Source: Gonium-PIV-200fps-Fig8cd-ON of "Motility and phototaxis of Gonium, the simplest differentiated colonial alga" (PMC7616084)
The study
The authors combine cell tracking, flow measurement, high-speed imaging and modelling to ask how Gonium pectorale, a flat 16-cell green alga with two flagella per cell, swims and steers relative to light.

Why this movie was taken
Freely swimming colonies move in complex 3D paths, so one colony is held still by suction on a glass micropipette (right side) and the surrounding fluid is filmed for micro-particle image velocimetry (PIV). Single greyscale panel; the colony is seen from the back, flagella pointing away from the viewer. There is no fluorescent marker; small specks in the fluid are presumably the flow tracers. A blue LED, about 1 lux, lies a few millimetres below the bottom of the image. "ON" in the name indicates the blue-light recording; a separate "OFF" file exists. Whether the light comes on during this clip or just before is not stated. The file name gives 200 frames per second; many frames seem duplicated, so playback timing is uncertain. No scale bar or clock; the pipette's inner diameter is about 20 µm. Flow near the pipette is unreliable.

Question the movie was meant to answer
How does the fluid around the held colony move under blue light from one side, and does it differ between places or over time?

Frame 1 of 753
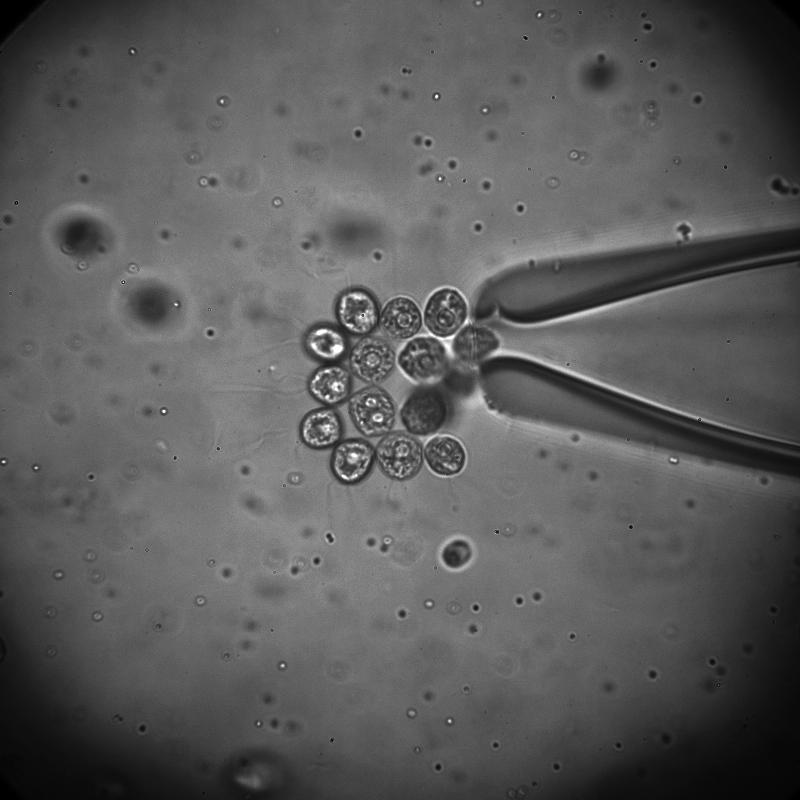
The system is a colony of *Gonium pectorale*, a flat plate of 16 *Chlamydomonas*-like cells joined by extracellular matrix. From other work, the four central cells beat their two flagella in a breaststroke that mainly pushes the colony forward, while the 12 peripheral cells beat theirs more in parallel and slantwise, adding thrust and spinning the plate about its axis. No cell or nerve coordinates them: each cell has its own eyespot and adjusts its own beat. As the colony spins, light from one side makes peripheral cells brighten and dim in turn, and unequal forces steer it.

Suction stops that spin, so the same cells keep facing the LED. If they change their beat, tracer motion beside them should differ from that on the far side.

Here the colony is intact and nearly face-on, with four central cells ringed by peripheral ones; about 15 are discernible, the rest probably hidden at the pipette mouth, where one cell is pressed against the opening. Granular cytoplasm and round bodies, probably pyrenoids, suggest healthy cells. Faint flagella reach outward from the edge opposite the pipette and from the LED-facing edge, so both carry the machinery to drive flow. One still frame cannot show beating, flow or a light response.

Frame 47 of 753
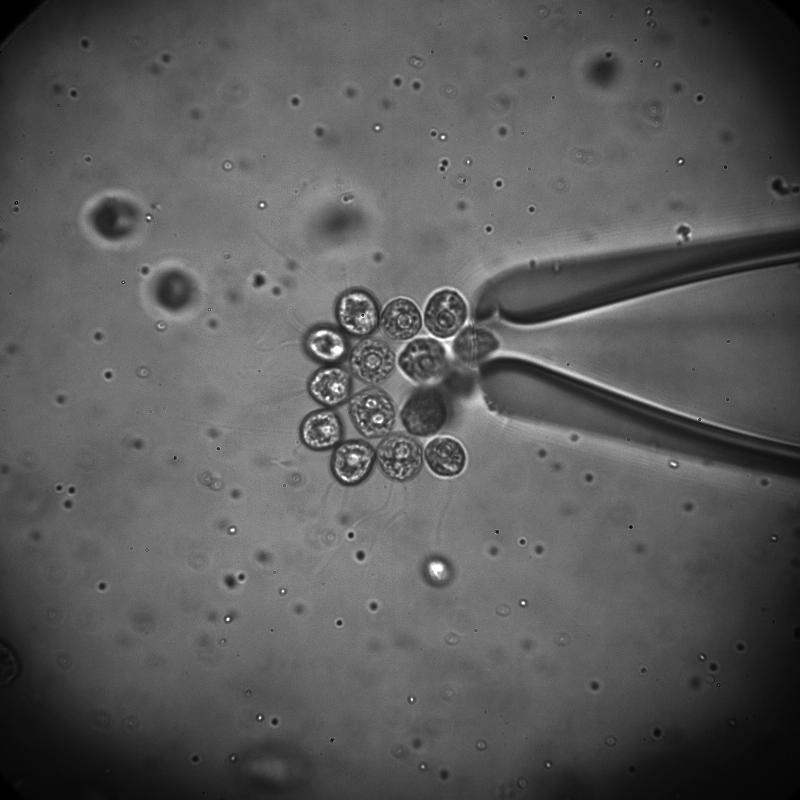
The peripheral cells are actively beating, and the fluid around the held plate is circulating. Flagella on the LED-facing edge and on the edge opposite the pipette take up different positions from frame to frame, while the cell bodies barely shift. Suspended material rises along the edge opposite the pipette, drifts toward the pipette on the side away from the LED, and drifts away from it on the LED side. This clockwise swirl fits slanted peripheral strokes that would otherwise spin the colony: suction blocks the reaction, so the fluid turns instead.

Flow probably also runs through the focal plane, as forward thrust would require: a rounded, cell-sized body on the LED side changes focus as it drifts, and two others on the far side sharpen. One blurred body on that side moves against the swirl, perhaps at another depth. Both sides are driving flow, but their speeds cannot yet be compared fairly, so no light response can be claimed.

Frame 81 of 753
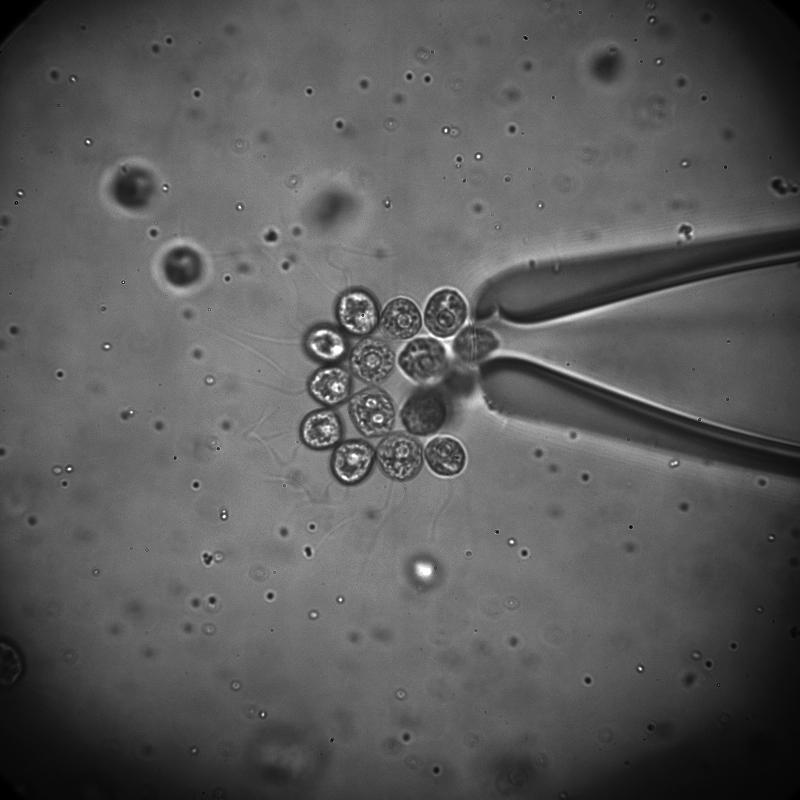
The peripheral cells keep pumping steadily and the swirl keeps its clockwise sense, with the plate still locked in place. At the corner between the far-side edge and the edge opposite the pipette, a small clump is carried about one cell diameter past the flagella, while tracers well out on the far side advance roughly a third as far. That falloff is expected when viscosity dominates and the flagella are the only pump.

Peripheral cells hold some flagella as long, nearly parallel pairs and others sharply bent, which fits the parallel stroke and independent, unsynchronised beating. Curved flagella also show at the far-side corner, so cells turned away from the LED are active too.

The blurred body on the far side still creeps away from the pipette, while a sharp tracer beside it is swept toward the pipette. This strengthens the idea that it lies at another depth, although it could be swimming itself. Nothing marks a sudden change in beating, so a light response remains unproven.

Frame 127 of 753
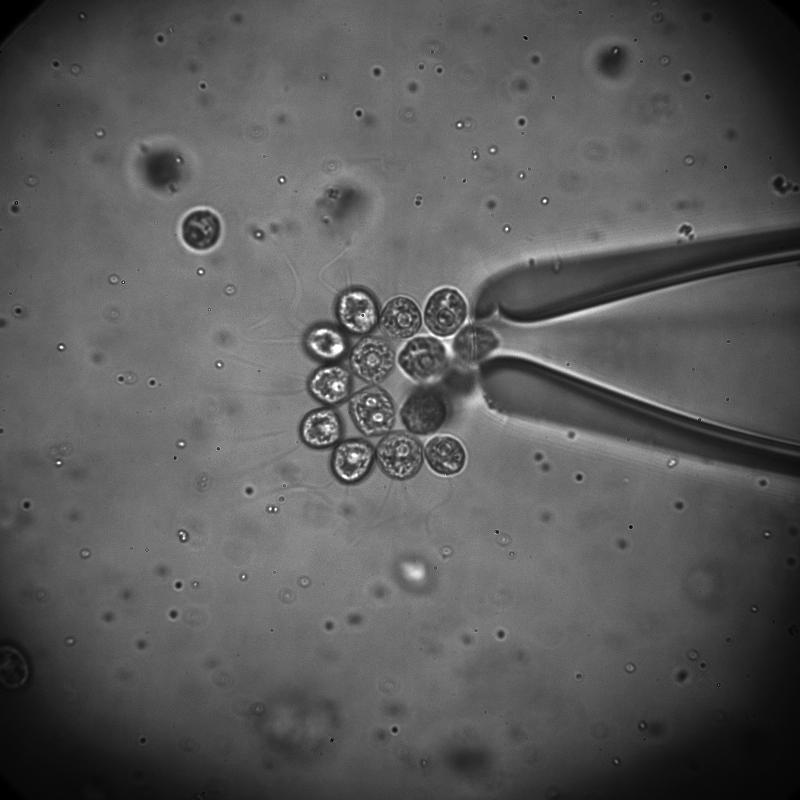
The peripheral cells keep driving the same clockwise circulation, and the held plate still does not turn. The flagella of cells at the far-side corner alternate between near-straight extension and deep bends, as expected of cycling power and recovery strokes; tracers opposite the pipette surge roughly every 25 frames, probably one beat, though its real duration is unknown.

The clump near this corner travels almost two cell diameters and crosses the blurred body without pushing it, so the two almost certainly lie at different depths. That body now creeps slightly toward the pipette, which weakens my earlier reading that it moves steadily against the swirl.

A neighbouring round body comes into focus as a cell with granular contents and, briefly, what may be a thin flagellum. It is probably a loose algal cell, carried largely passively, since a nearby tracer takes a similar path at a similar pace.

On the LED side, a clump and bright body still drift away from the pipette. Pumping continues on both sides, without an obvious step that would signal a light response.

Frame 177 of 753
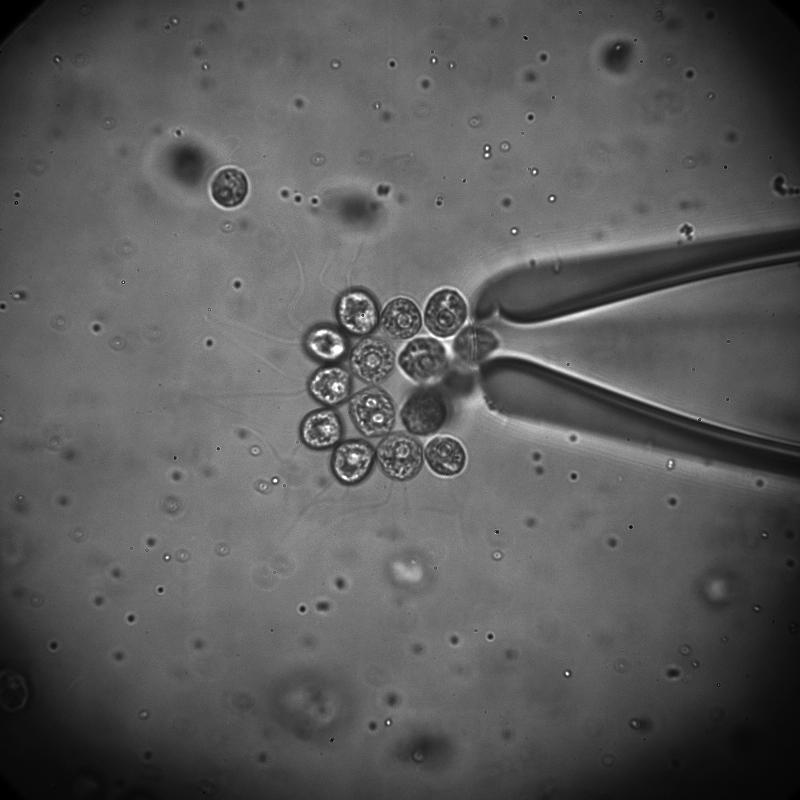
The peripheral flagella continue to pump, and the fluid keeps its clockwise swirl around the stalled plate. The loose cell moves just over one cell diameter, up past the colony's far-side corner and toward the pipette. A tracer beside it takes almost the same path over the same distance, which strengthens the case for passive transport. The cell's inner pattern also changes, probably because it tumbles in the shear, though a focus shift could do the same.

The blurred body near that corner now drifts clearly toward the pipette, but only about a third as far as the clump crossing it. So it is in the swirl too, probably in slower fluid at another depth.

On the LED side, tracers move away from the pipette and then curve along the edge opposite it, completing the turn. One faint cell far out beyond that corner moves against this, by its own swimming or in flow at another depth. The flagella cycle between bent and extended shapes, with no visible step in pumping.

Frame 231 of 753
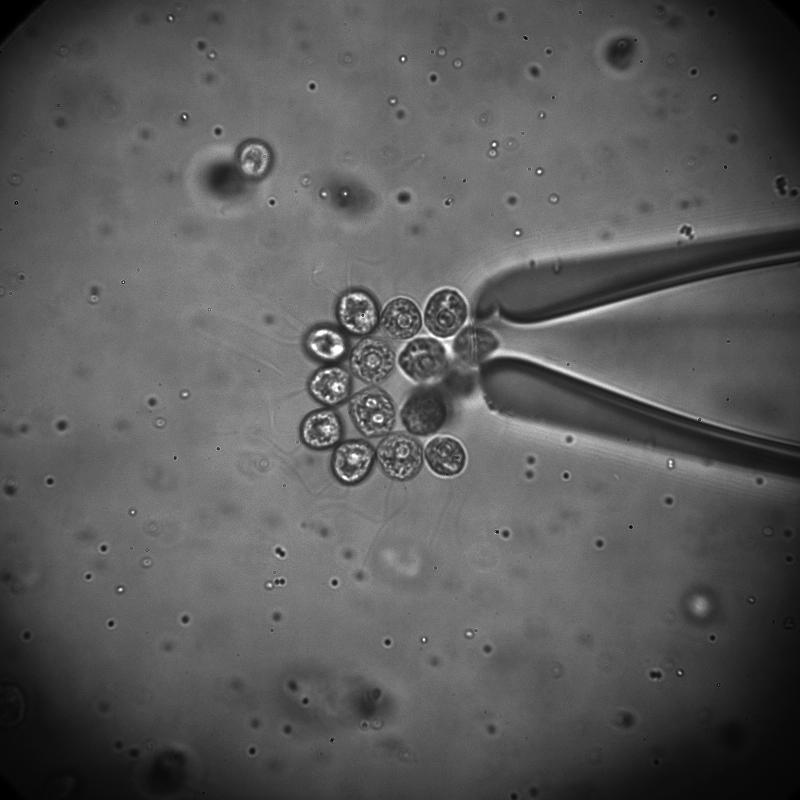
The beating colony is driving a three-dimensional flow, which now shows more clearly on the side away from the LED. The loose cell is carried about one cell diameter outward and toward the pipette, while its dark interior and bright rim give way to a bright interior and dark rim. A row of three tracers nearer the colony travels a similar distance and also turns from dark to bright. Because both change focus together, fluid here is probably also moving along the viewing axis, as the colony's blocked forward thrust would require; tumbling alone would not affect the tracers.

The loose cell slides across a blurred body without deflecting either, so they lie at different depths. The other blurred body, nearer the colony, nearly stalls, so the drift toward the pipette I described was not sustained; it may be in slow fluid or swimming weakly.

On the LED side, a dark, cell-sized body moves nearly two diameters away from the pipette and toward the plate. Pumping continues there too, with no clear step suggesting a light response.

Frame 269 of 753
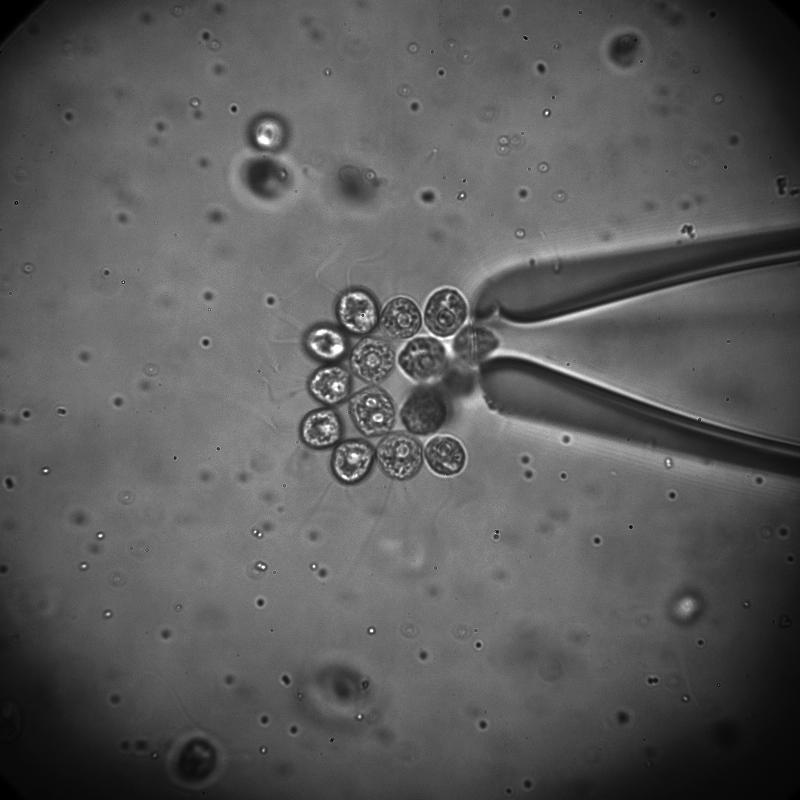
The held colony keeps pumping, and on the side away from the LED the flow probably carries cells along the viewing axis as well as around the plate. The loose cell moves about two-thirds of a diameter outward and slightly toward the pipette, its centre brightening further. The blurred body beside it travels a full diameter toward the pipette and sharpens until cell-like internal contrast appears. Nearby tracers pass from bright points to rings. This fits material being carried the same way through focus at different depths, although tumbling or swimming could contribute to the cells' changes.

That body now outpaces the loose cell, so either it has entered faster fluid or it swims. Far out on the LED side, another cell sharpens while moving toward the pipette, against the swirl, so it too may be swimming or at another depth.

Tracers nearer the plate move roughly half to two-thirds of a cell diameter on both sides, and peripheral flagella still cycle through extended and bent shapes. No lasting light-dependent difference is evident.

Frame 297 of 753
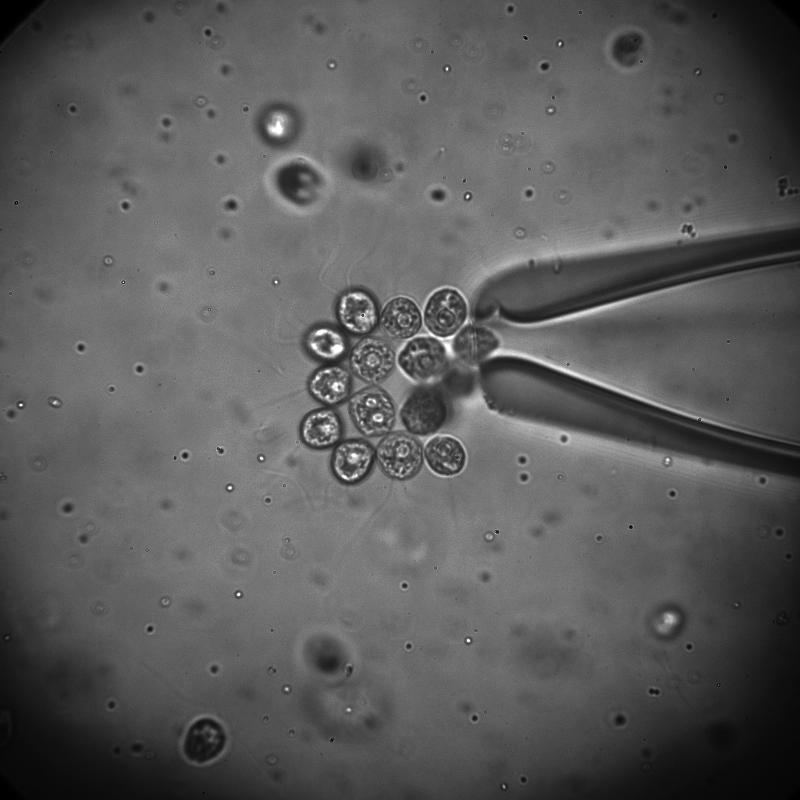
The flagella on the edge opposite the pipette now show how cyclic beating produces a net current. While the corner cells' flagella are short and sharply bent (frames 269–277), tracers beside that edge slip backward against the swirl by about a fifth of a cell diameter. The flagella then straighten and sweep toward the far side (frames 279–293), and the same tracers run forward by about 1 to 1.3 diameters, slowing as the flagella bend again. This is a recovery stroke giving way to a power stroke, one full beat in about 28 frames: in viscous flow both move fluid, but the extended flagellum moves more. Tracers on the far side make a smaller back-and-forth movement, so the pulse reaches beyond the flagella.

The tracers beside the edge also turn from dark to bright or ring-like, supporting flow along the viewing axis. The darker far-side cell shifts most of a diameter toward the pipette while wobbling with this pulse, so flow carries it, perhaps aided by swimming.

The distant LED-side cell now heads mainly toward the plate, weakening my suggestion that it moves against the swirl. Without comparable tracking beside the LED-facing cells, this pulse is not evidence of a light response.

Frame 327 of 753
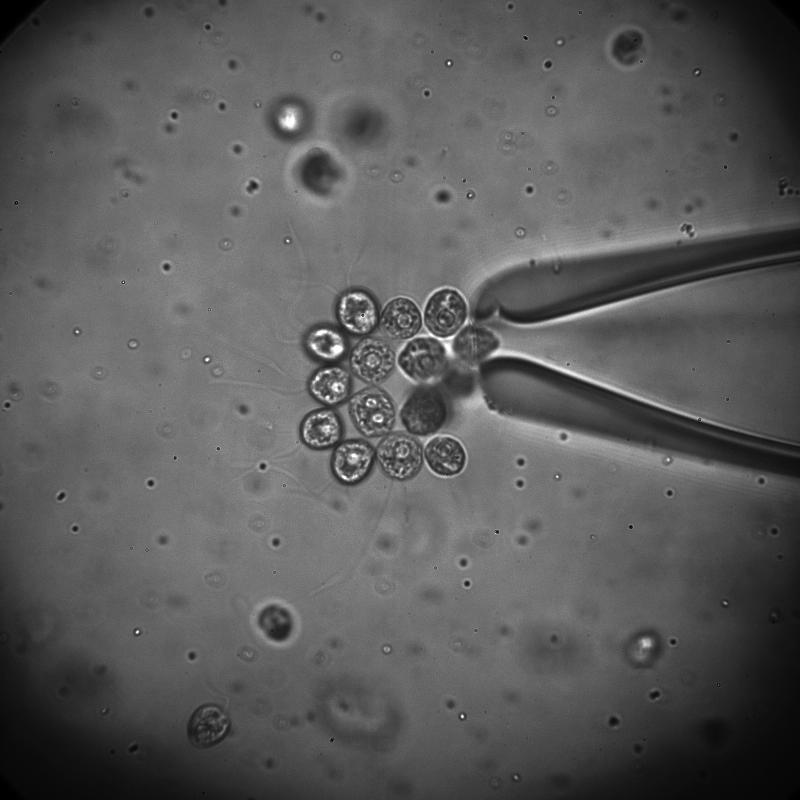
The peripheral cells still pump in pulses, and the far-side fluid shows how a pulse sets passing cells in motion. The darker loose cell and the clump beside it wobble in place for most of the interval, then jump together toward the pipette by nearly half a cell diameter in the final step, while the corner cell holds its flagella long and nearly straight. Their shared timing supports carriage by flow rather than swimming. The blurred body instead moves about one diameter outward from the plate, faster toward the end; it may be swimming or riding flow at another depth.

On the LED side, a cell is carried about 1.4 diameters away from the pipette and inward, sharpening as it goes, as expected if the swirl also crosses the focal plane. LED-facing cells extend a flagellum about three cell diameters long, so they are beating too. The more distant cell creeps only slightly plateward while its contents sharpen, so it lies in slower flow or partly resists it by swimming. These mixed speeds do not isolate a light response.

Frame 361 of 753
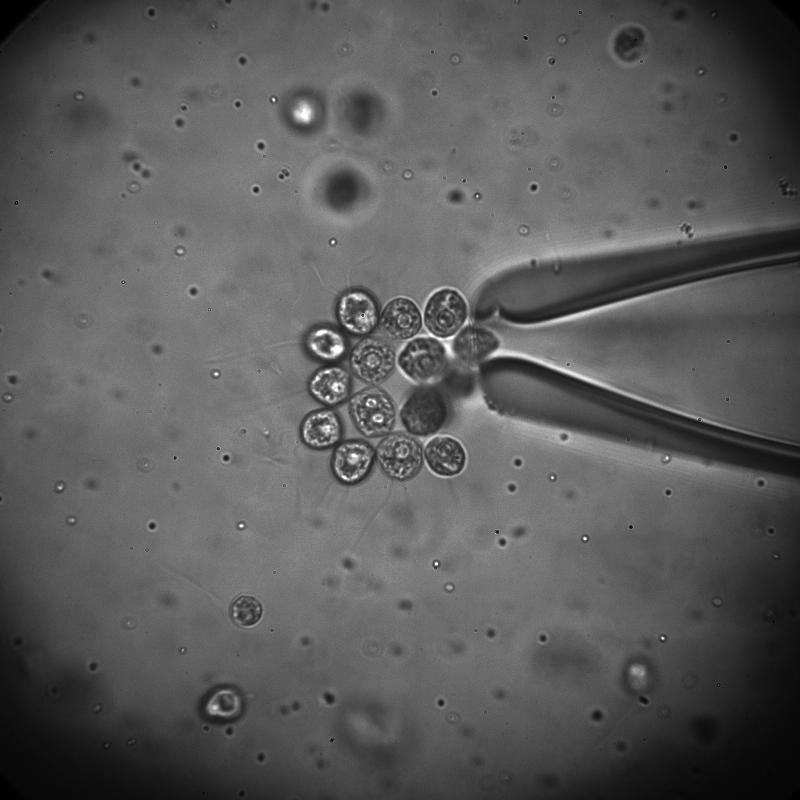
The peripheral cells still drive fluid in pulses, which now appear on both sides of the plate. A tracer beside the far-side corner advances about one cell diameter toward the pipette in steps, stalling or slipping back slightly between them. One of its steps coincides with the main jump of the nearer LED-side cell away from the pipette, but tracers on the two sides do not otherwise speed up and slow down together, so each edge is probably pumping to its own timing.

The two sides also differ in strength: at one and a half to four diameters from the plate, tracers on the LED side run about twice as fast as those on the far side. Stronger beating there is one explanation; slower fluid around the loose cells on the far side is another, so this is not yet a light response.

As the LED-side cell sharpens, a long flagellum comes into view, supporting its identity as a loose, Chlamydomonas-like cell. Its own beating could therefore contribute to the jump. The more distant cell moves about half a diameter plateward and slightly against the swirl, so it may also swim.

The darker far-side cell moves inward and blurs while the nearby clump moves outward, weakening my claim of shared carriage; it is at another depth or swimming.

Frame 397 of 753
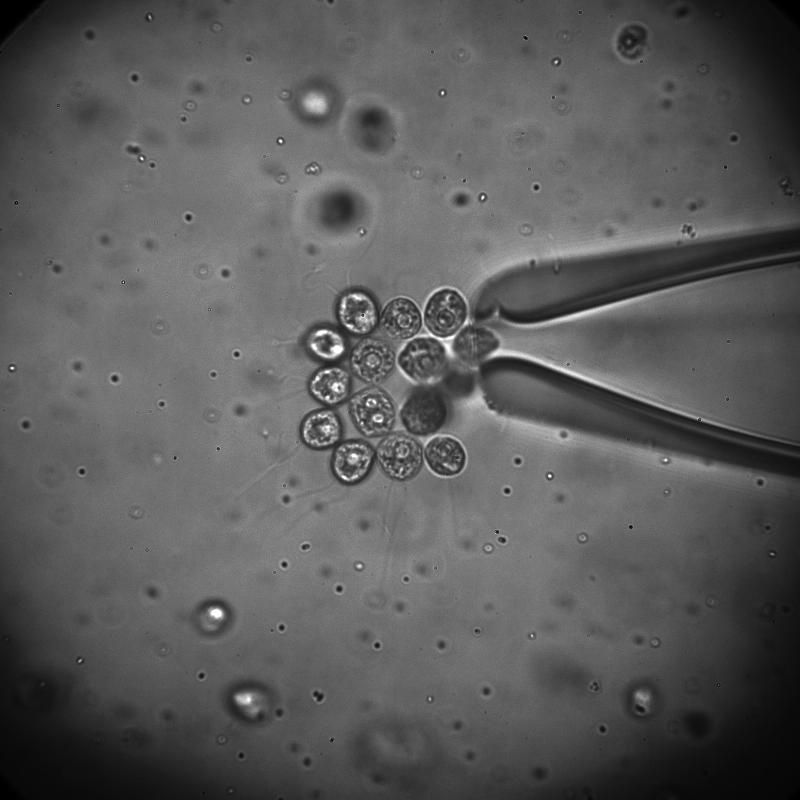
The peripheral cells pump both sides of the plate, but the pulses only briefly coincide. The loose cell on the LED side and a tracer beside the far-side corner slip back together around frames 373–377 and then both run forward with the swirl. From about frame 391 they part: the cell slips back again while the tracer keeps advancing. Tracer speeds on the two sides show no reliable common rhythm, so the earlier coincidence was probably two independent beats of similar period falling into step for a cycle. In other work, flagella of separate Volvox cells lock through the fluid only when close together (PMC4113993), which fits neighbouring cells, rather than opposite edges, sharing a pulse.

The LED-side cell moves about 0.8 diameter, its granular interior giving way to a bright core, so it is probably also drifting along the viewing axis. The more distant cell moves about two-thirds of a diameter toward the pipette, against the swirl, and the blurred far-side body sinks plateward; both may swim or lie at other depths.

Fluid on the LED side now goes round the plate more than twice as fast as on the far side. That imbalance persists from the previous interval, but with light onset unknown its cause cannot be named.

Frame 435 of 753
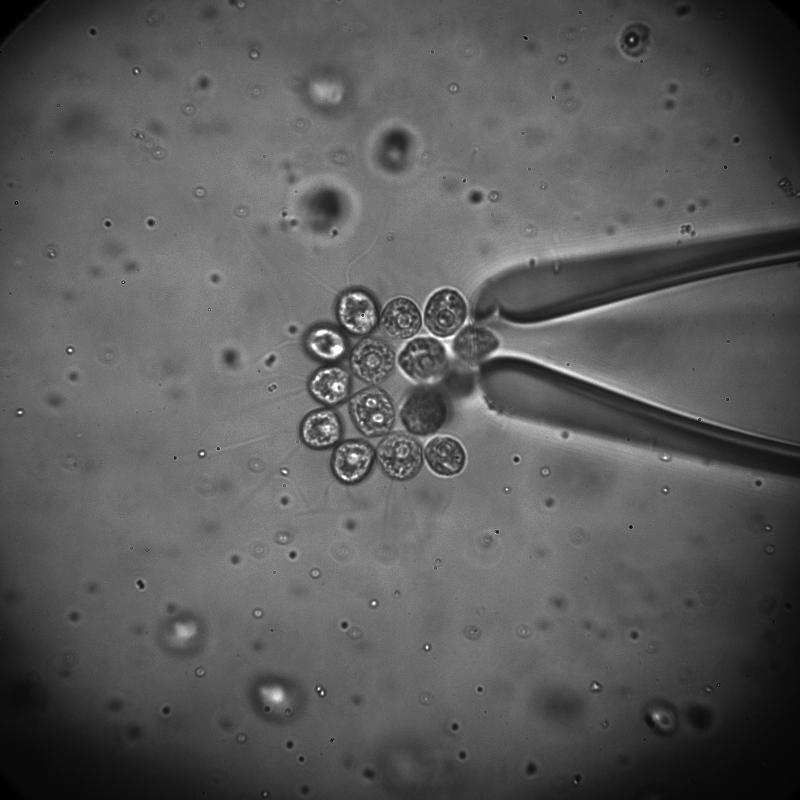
The peripheral cells seem to be moving fluid through the plane of the plate as well as around it. Beside the edge opposite the pipette, clump-like particles come into focus among the flagella, then drift outward; they probably arrived along the viewing axis. Two tracers beyond the far-side corner change from dark to bright to ring-like as the swirl carries them outward, the nearer one almost 1.5 cell diameters and the farther about half that. This supports axial flow, though its direction cannot be read from focus alone.

Late on, both tracers jump while the corner cell spreads long flagella, yet the nearest LED-side loose cell barely moves. This again fits edges that pulse separately, although that cell, blurring as it drifts outward, may also have left the faster fluid. Its neighbour moves over half a diameter toward the pipette, against the swirl, so it may swim or lie at another depth. The mismatch is too brief to be called a light response.

